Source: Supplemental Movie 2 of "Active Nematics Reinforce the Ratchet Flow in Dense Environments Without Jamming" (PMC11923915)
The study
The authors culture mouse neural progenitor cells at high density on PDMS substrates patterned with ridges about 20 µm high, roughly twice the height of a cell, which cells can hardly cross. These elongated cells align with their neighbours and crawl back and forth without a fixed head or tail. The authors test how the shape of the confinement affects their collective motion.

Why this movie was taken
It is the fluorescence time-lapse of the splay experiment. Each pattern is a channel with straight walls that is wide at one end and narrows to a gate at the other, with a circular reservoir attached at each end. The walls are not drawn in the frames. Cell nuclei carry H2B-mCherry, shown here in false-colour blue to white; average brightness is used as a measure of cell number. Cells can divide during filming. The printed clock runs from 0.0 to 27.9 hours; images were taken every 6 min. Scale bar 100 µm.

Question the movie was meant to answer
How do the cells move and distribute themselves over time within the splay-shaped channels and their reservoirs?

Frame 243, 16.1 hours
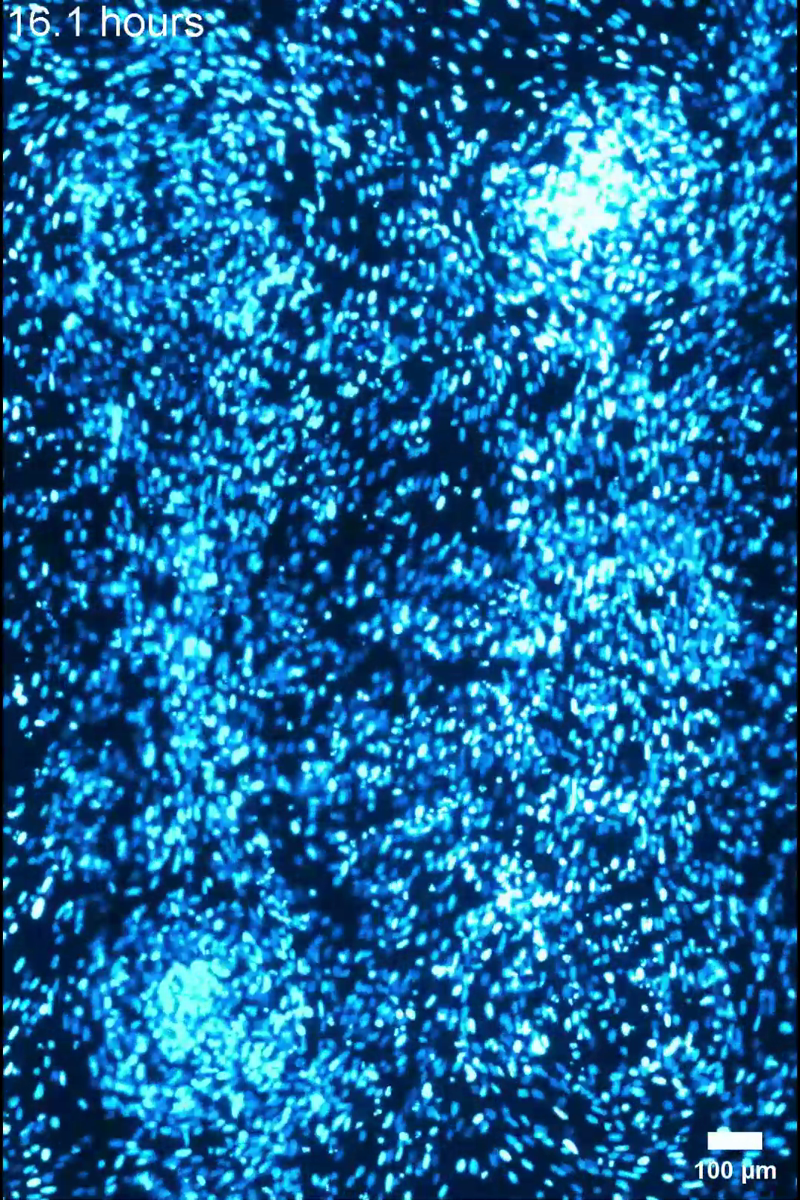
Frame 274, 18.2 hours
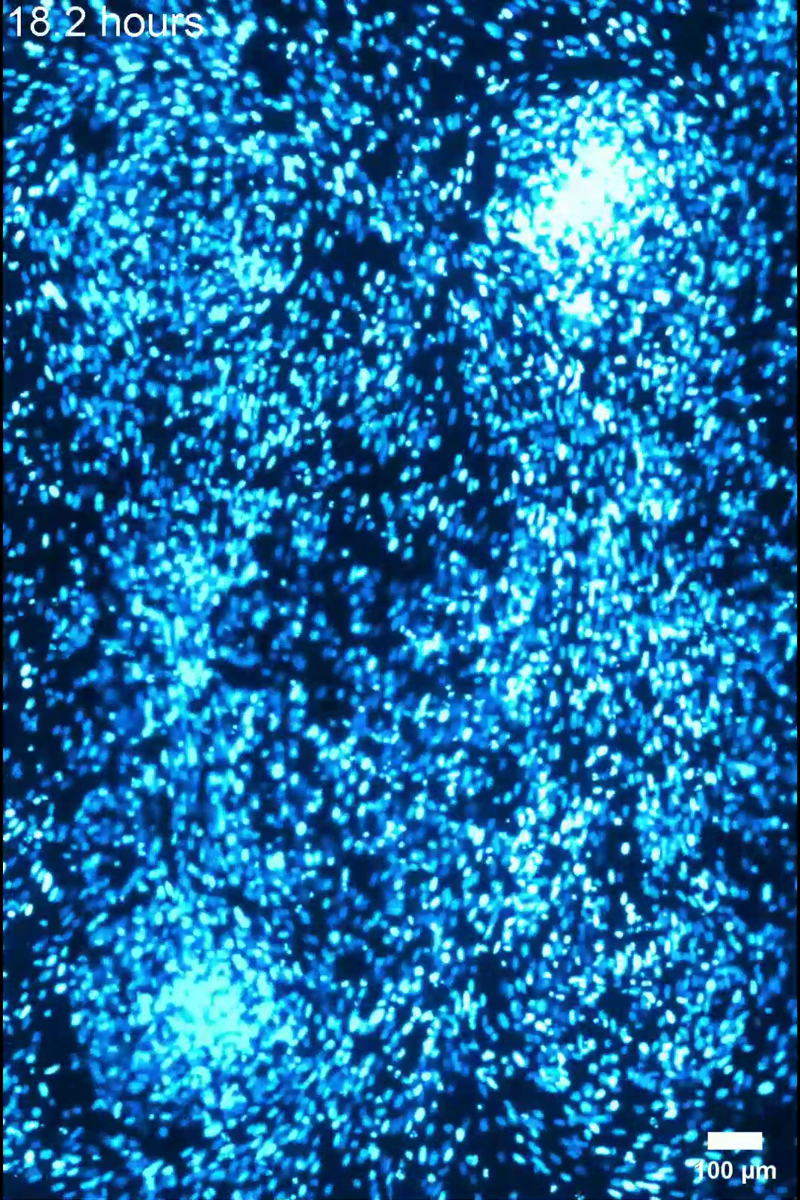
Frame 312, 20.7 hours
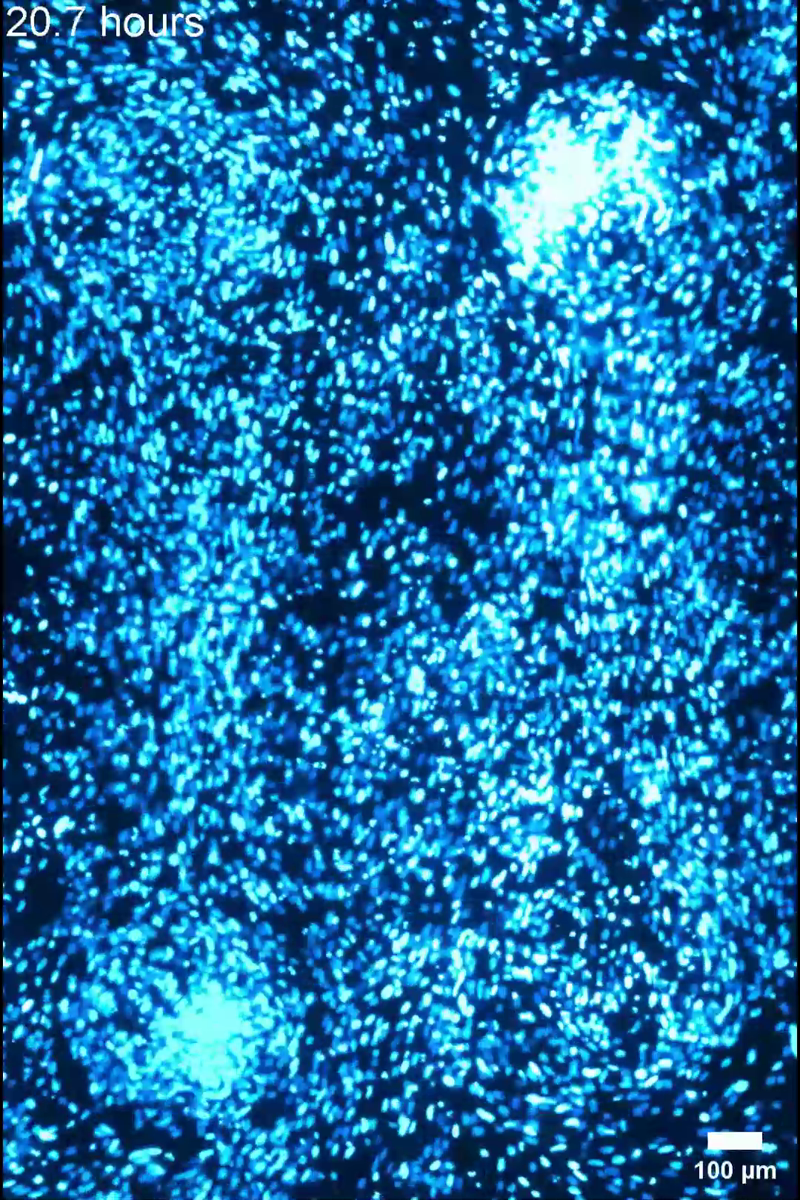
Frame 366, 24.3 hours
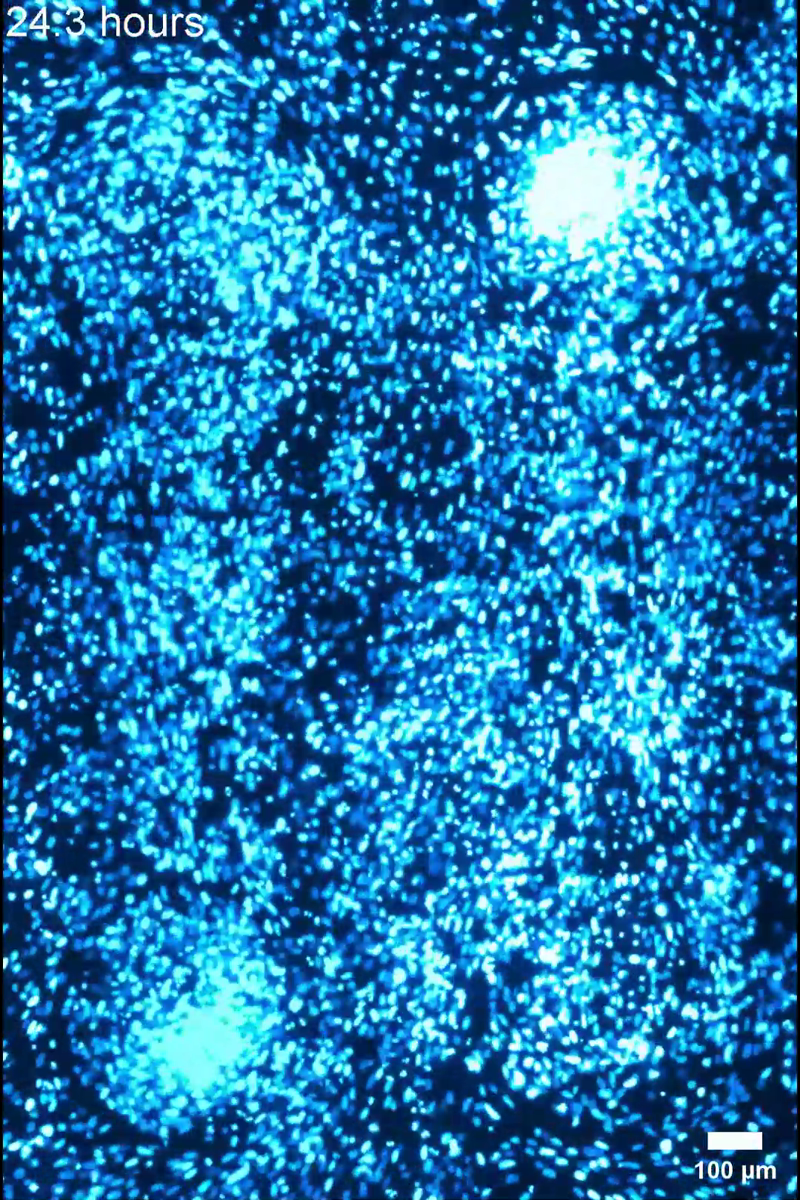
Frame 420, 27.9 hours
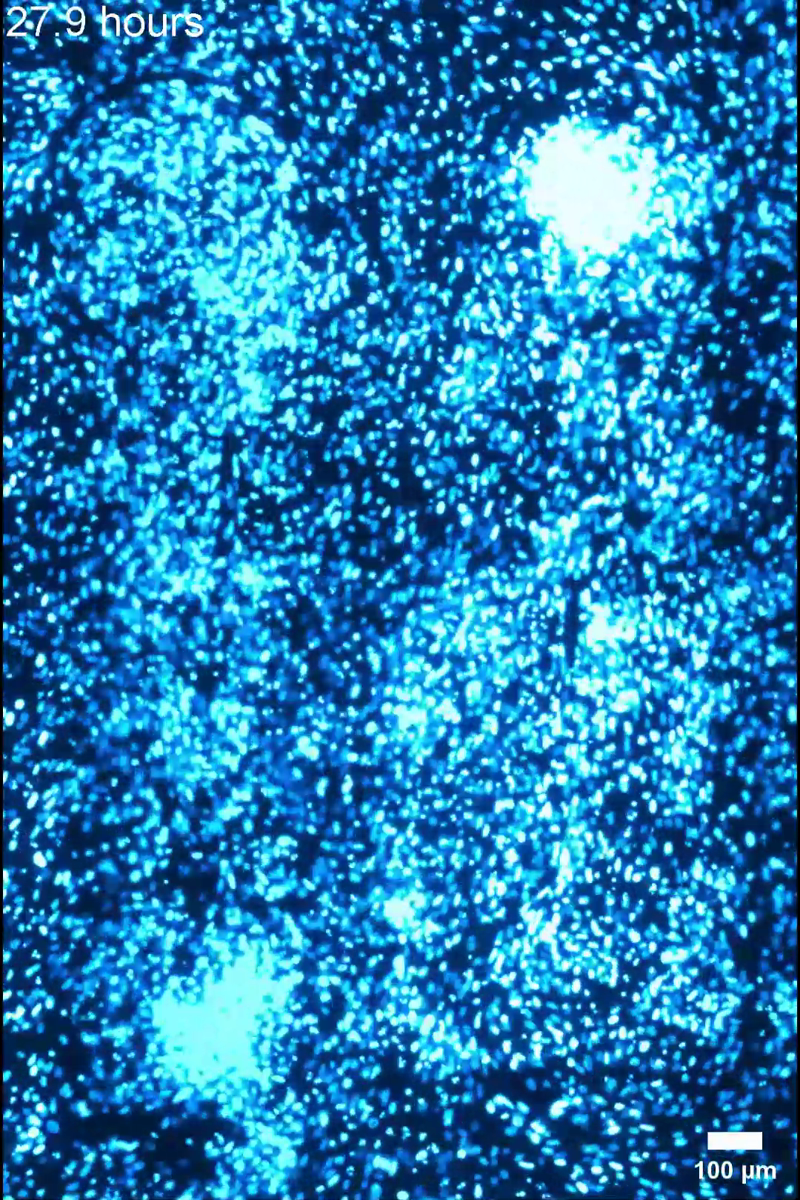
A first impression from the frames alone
The mounds contract to about half the reservoir width and pull away from the ridge. Seen in frames: the first pattern's core changes from an oblique mass ending at the rim (20.7 h) to a rounder core within a looser ring of separate nuclei (23 to 24 h). The core brightens while the ring dims, then widens again by 27.9 h. The neighbouring core is also off-centre and does not fill its disc. Inference: simple filling by a biased flow should spread cells to the wall, so something pulls them inward, such as adhesion with contractility (dewetting), or +1/2 orientation defects. Accumulation at +1/2 defects is known from other neural progenitor cultures. Layering is not resolved here.

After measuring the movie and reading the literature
Cells heap centrally but do not contract
In two of two round wells at the narrow end of a funnel, neural progenitor cells build a dense heap that does not fill the well, but in neither well does the heap shrink or drain the looser ring of cells around it; it keeps growing.

No control in this paper's movies can test what causes the heaps: there are no stacks, no unsaturated images and no closed disc. What can be tested is whether they contract, and they do not.

Averaged frames reveal the ridges, so each core can be placed against its wall. In 2 of 2 narrow-end wells a compact saturated core sits inside a ring of separate nuclei and does not fill the well. One of the two becomes rounder and more central between 20.7 and 24 h, with eccentricity falling from 0.85 to 0.42; the other stays elongated.

Contraction fails in 2 of 2. Core area rises from 14% to 24% of the disc in one well and from 9% to 20% in the other between 20.7 and 27.9 h. In the reader's favour, lower thresholds show a brief dip in the first well while its oblique arm is lost, and ring brightness dips by about 5%. But detected ring nuclei stay at 80 to 90 in both wells, while the same detector registers a rise in a wide-end well. In the second well the core extends toward the wall.

What is seen, then, is a steady ring and a growing, clipped core. Nuclear tracking and image correlation also find net inward drift in the outer part of 4 of 4 ridge-bounded discs, present from the first hours and not rising at 20.7 h. Several results limit this. Two of those four discs form no comparable core. The drift disappears in one wide well after 24 h. The pseudo-discs on unpatterned ground are mostly near zero but reach two to three standard errors in some intervals. They contain no ridge, so a bias beside ridges is possible. At its measured size the drift should drain the ring unless division, ridge crossing or return flow refills it. I take the sign as likely and the size as unreliable.

Dewetting is not supported. Detected +1/2 defects are at barely higher density than radius-matched points in the narrow wells and lower in the wide ones, a weak test because orientation is unreadable in the core. The paper's simulation shows no central heap, but its late profile varies from even to edge-rich, so it does not settle the matter.

Fig. 2B of the paper already pictures the compact core inside the drawn circle; the text read treats reservoirs as mean intensities, and the supplement acknowledges saturation. Mound formation by neural progenitors is already known. This is a confined case of known behaviour; only its time course within the well is added.

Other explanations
1) Contraction or active dewetting at 20.7-24 h (about 10%). For: TR rounds, its oblique arm is lost, a brief area dip at mid thresholds, a 5% ring dip. Against: core area grows in 2 of 2, rings keep their nuclei in 2 of 2, inward drift does not increase, BL does not round. Brief rearrangement of the TR arm is not excluded. 2) Heaping at +1/2 defects as main cause (about 10%). For: accumulation at +1/2 defects is known from NPC cultures; nuclei lie mostly tangential to the wall early (0.65-0.73, declining to 0.2-0.3 late in the narrow wells), favouring net +1 winding. Against: local density percentile at detected +1/2 points 0.56 versus radius-matched 0.52 (TR), 0.52 versus 0.51 (BL); before the core forms 0.55 versus 0.51 and 0.51 versus 0.51; in wide wells lower than the null (0.45 versus 0.50 and 0.52). Weak test: director taken from nuclei, up to 15 defects per disc late, unreliable in the core. 3) Saturation artefact (about 10% for the core as a whole; probably sharpens its edge). Against: the profile is centrally peaked below saturation, in BL from about 12 h. 4) Simple filling as in the paper's agent model: not decided. In one simulation run the ink density is edge-rich at the last frame (0.075 centre, 0.225 near the wall) but almost even at frame 400 (0.173, 0.171, 0.189, 0.191); it shows no central heap at any of six times sampled, with marker overlap uncorrected.

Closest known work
Nearest opened: PMC10019763 (passages), which says neural progenitor cells form aggregates on top of the monolayer and that their extrusion led to cell mounds, citing Kawaguchi, Kageyama and Sano 2017. Same: cell type and mounding. Different: its own cells are myoblasts, and the citation concerns defect-centred mounds. Left as new: only the time course inside ridge-bounded wells (steady ring, growing core, 2 of 2). PMC11923915 (source, opened): pictures the same mounds in Fig. 2B without analysing their shape. PMC10372565 (abstract opening only): fibroblast density varies near ridge-imposed +1 defects, not explained by collective migration. PMC12247727 (passages): cites accumulation near defects, studies glioma. PMC8767198 (passages): cites Kawaguchi 2017; computes defect positions; no mounds. PMC7612693 could not be opened and Kawaguchi 2017 was not found in the open collection: leads only.

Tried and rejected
Contraction by thresholded area at five levels: no lasting shrinkage, a brief TR dip. Ring loss by nuclear counts: none. Onset of inward motion at 20.7 h: none. +1/2 defect co-location with radius-matched null: no clear effect. Sustained rotation: TR tangential drift strong at 0-14 h (0.73, 0.57 px per 6 min), near zero at 14-21 h, weak later (0.11, 0.20), so it does not explain the late core. Stage drift: jitter up to 3.6 px per step, fitted ridges within 2 px. First flow and counting runs returned nothing and were rerun. Withdrawn from my first draft: that the paper's model always fills toward the wall, and that drift is plainly absent in both pseudo-discs.

